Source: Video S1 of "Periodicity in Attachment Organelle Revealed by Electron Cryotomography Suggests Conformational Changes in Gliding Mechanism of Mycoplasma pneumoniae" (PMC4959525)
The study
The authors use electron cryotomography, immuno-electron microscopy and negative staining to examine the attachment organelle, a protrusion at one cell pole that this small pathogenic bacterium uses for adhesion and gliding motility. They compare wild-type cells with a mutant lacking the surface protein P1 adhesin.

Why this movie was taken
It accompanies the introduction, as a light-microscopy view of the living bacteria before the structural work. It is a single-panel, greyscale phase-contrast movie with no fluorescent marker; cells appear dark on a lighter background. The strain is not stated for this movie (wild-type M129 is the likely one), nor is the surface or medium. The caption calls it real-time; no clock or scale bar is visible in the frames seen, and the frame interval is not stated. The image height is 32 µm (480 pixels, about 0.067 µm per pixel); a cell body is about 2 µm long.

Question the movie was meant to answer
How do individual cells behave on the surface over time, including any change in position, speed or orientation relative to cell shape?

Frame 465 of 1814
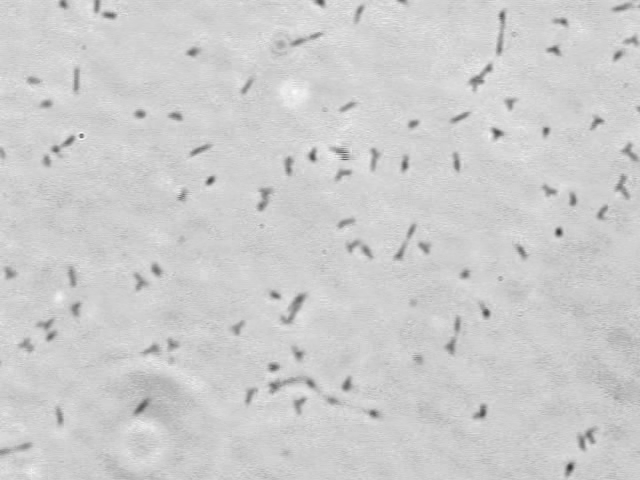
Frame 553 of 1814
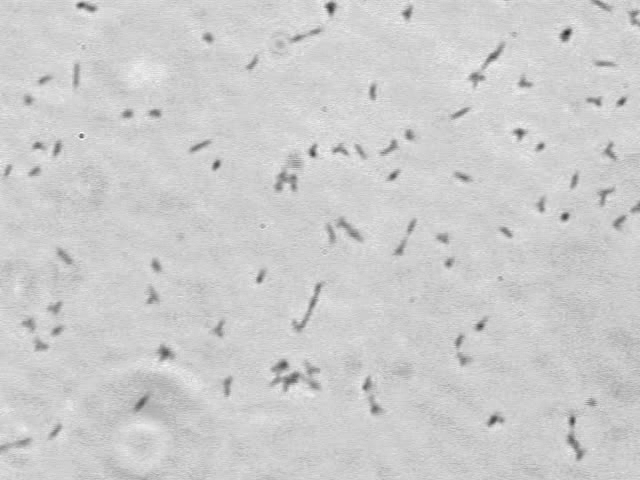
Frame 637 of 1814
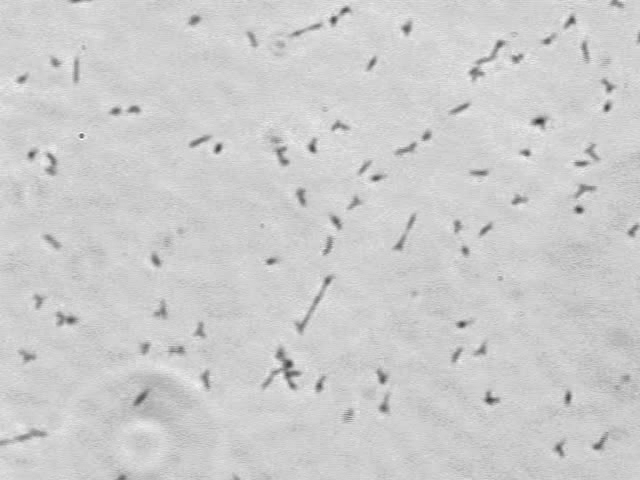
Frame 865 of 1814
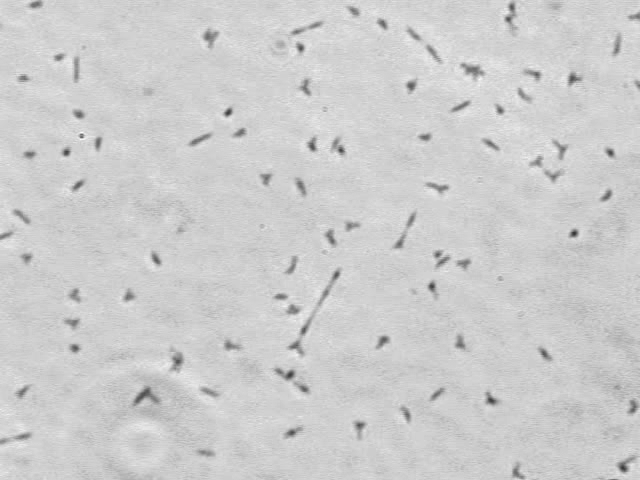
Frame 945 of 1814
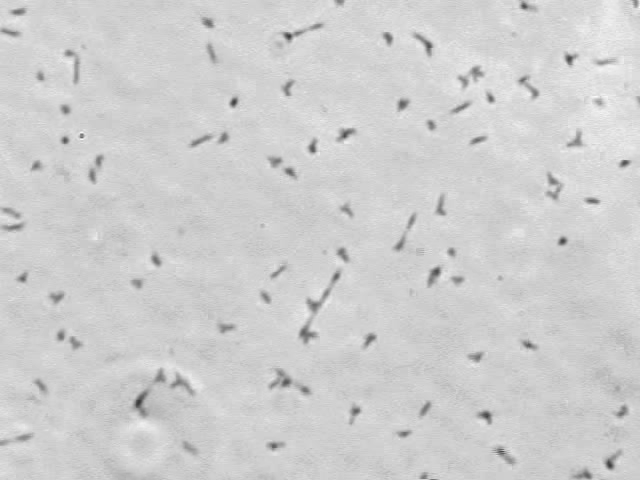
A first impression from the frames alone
A form drawn out from both ends creeps to about 5 µm, stalls and never breaks, keeping a third swelling on its shaft. Seen: a dark clump opens at about 465. The strand lengthens from roughly 3.4 µm (553) to 4 (637), 4.6 (865) and about 5 µm (1137), then holds to the end. Both ends move outward, far below the free pace of 0.015 µm per frame, and extension slows progressively. Dark ends and a swelling nearer the upper end, about a third of the way down, are visible from about 1197 to 1813. Inference: the slowing looks like a compliant body creeping under a nearly constant pull, so one strand may show how an elastic load balances gliding force. The swelling suggests three bodies or a failed division (trapped DNA or a third cell) rather than one simple bridge. Its survival contrasts with shorter waisted forms that parted. An alternative is that both poles simply switched off.

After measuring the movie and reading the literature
A beaded bacterial thread stretches and nearly stalls
In one film of crawling Mycoplasma pneumoniae, one multi-lobed form (1 of 4 joined forms examined) is drawn out into a thin beaded thread about 5 µm long whose stretching slows almost to nothing without breaking, probably because its crawling ends pull against the thread, although tension in this thread was not tested.

Mycoplasma pneumoniae glides with its attachment organelle in front, and gliding is credited with separating its poles at division. Does one long strand here show that pull meeting a load? The direct test, cutting the strand, cannot be run, and it never broke; its tension is untested.

The observation holds for this one strand. With stage drift of up to 1.5 µm removed, its end bodies separate from 1.6 µm at frame 465 to 3.4 at 585, 4.25 at 861 and 4.77 at 1781. A two-lobed control stays near 1.8 µm in 13 of 15 samples. The rate falls from 0.020 to 0.0003 µm per frame; it briefly rises at 701-781 and never quite reaches zero. The fast early part includes unfolding. From 585 the ends move out 0.94 and 0.42 µm, but after 701 the lower moves more. The swelling is visible from about 541; the lower span stretches first and the upper later.

Slowing under load is likelier than plain stopping. Free cells are nearly all-or-none: of 652 windows, 548 move at a median 0.0138 µm per frame, 97 are idle and 7 lie between. Both strand ends passed through that rare range before settling. After 901, however, they look like idle cells, so the plateau could be motors off.

Two neighbouring threads broke. One of the two recoiled: a gap of about 1.1 µm opened within four frames, some 20 times faster than gliding, and the stub swung and darkened. Three of four freed ends then glided; one stayed still. The other break, in a pair that had nearly stalled, is weaker evidence: its bridge was already near noise, it showed no gap-opening recoil, and full speed took about 50 frames, so restarting motors may have caused the break. The two-lobed cell shows that joined lobes can stay idle.

The swelling is most likely a lobe of a multi-lobed parent, but the form comes out of a clump and its identity is lost there. DNA or a third cell cannot be excluded.

The source paper uses this video only to illustrate gliding; none of Figs 1-5 shows the live experiment. Gliding-driven pole separation and a trap-measured stall force are known. What is left is one measured curve and one recoil: a modest new case of a known kind. The 2006 imaging study cited by others could not be read.

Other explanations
1. Ends simply stopped gliding (about 30% for the slowing, about 50% for the late plateau). For: 97 of 652 free windows are idle; M. pneumoniae is reported non-motile around organelle duplication; the two-lobed cell never stretched; one freed filament bead stayed still. Against: free cells are nearly all-or-none (7 of 652 intermediate), whereas both strand ends passed through slow speeds; small but non-zero late extension.
2. The thread or ends stick to the glass (about 15%, overlaps rival 1). For: very stable after 1265. Against: the bead and both spans shifted as it extended. Not excluded.
3. Separate cells dragged together. For: it emerges from a clump that several bodies join and leave. Against: a continuous shaft links the bodies for over 1200 frames.
4. Swelling: a lobe of a multi-lobed parent (about 60%), since it resolves out of the upper lobe at 521-541 and a branched chain enters the clump at 5-165, but identity is lost in the clump. A folded-back arm, captured cell, trapped DNA or tube beading remain untested.
5. Drift or repeated-frame artefact: rejected.

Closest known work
Nearest opened: PMC2759538. It states that M. pneumoniae becomes non-motile at organelle duplication, then the old organelle resumes gliding and supplies the strength to carry the new one to the other pole. Same: gliding force stretches apart the two poles. Differs: no extension trace, slowing or recoil in the passages read; its non-motile phase also supports rival 1.
PMC8475190 (opened): motility seems the primary force for cytokinesis in M. pneumoniae (citing Hasselbring 2006); elongated dividing M. genitalium (1.65 µm mutant, 1.12 wild type).
PMC8498583 (opened): stall force 23.7 pN (M129) against an optical trap; there the load is a trap, not the cell's own thread.
PMC4833410 (opened): filamentous and detached-organelle mutants, no stretching kinetics in the passages read.
PMC4923136 (opened): review of organelle duplication and detached gliding organelles.
Left as new: one measured extension-and-slowing curve, its unequal spans, and one recoil. Hasselbring 2006 was not read (the id tried is not open) and may already show such forms.

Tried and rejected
Whole-window phase correlation for drift failed; fixed-window medians lost drifting cells. The uncorrected kymograph suggested downward sliding; that was drift. Mass conservation not usable: total darkness rises about 40%, since the early hook lies outside the band and phase contrast is not linear. Tracing the swelling through the clump failed. My first estimate of end movements (1.2 and 0.4 µm) was replaced by a measured 0.94 and 0.42, and the claim that the upper end does most of the work was dropped because it reverses after 701. The pair's break as a clean cutting test was downgraded. The control script stopped part-way at an edge error after printing the results used; the rest was rerun.

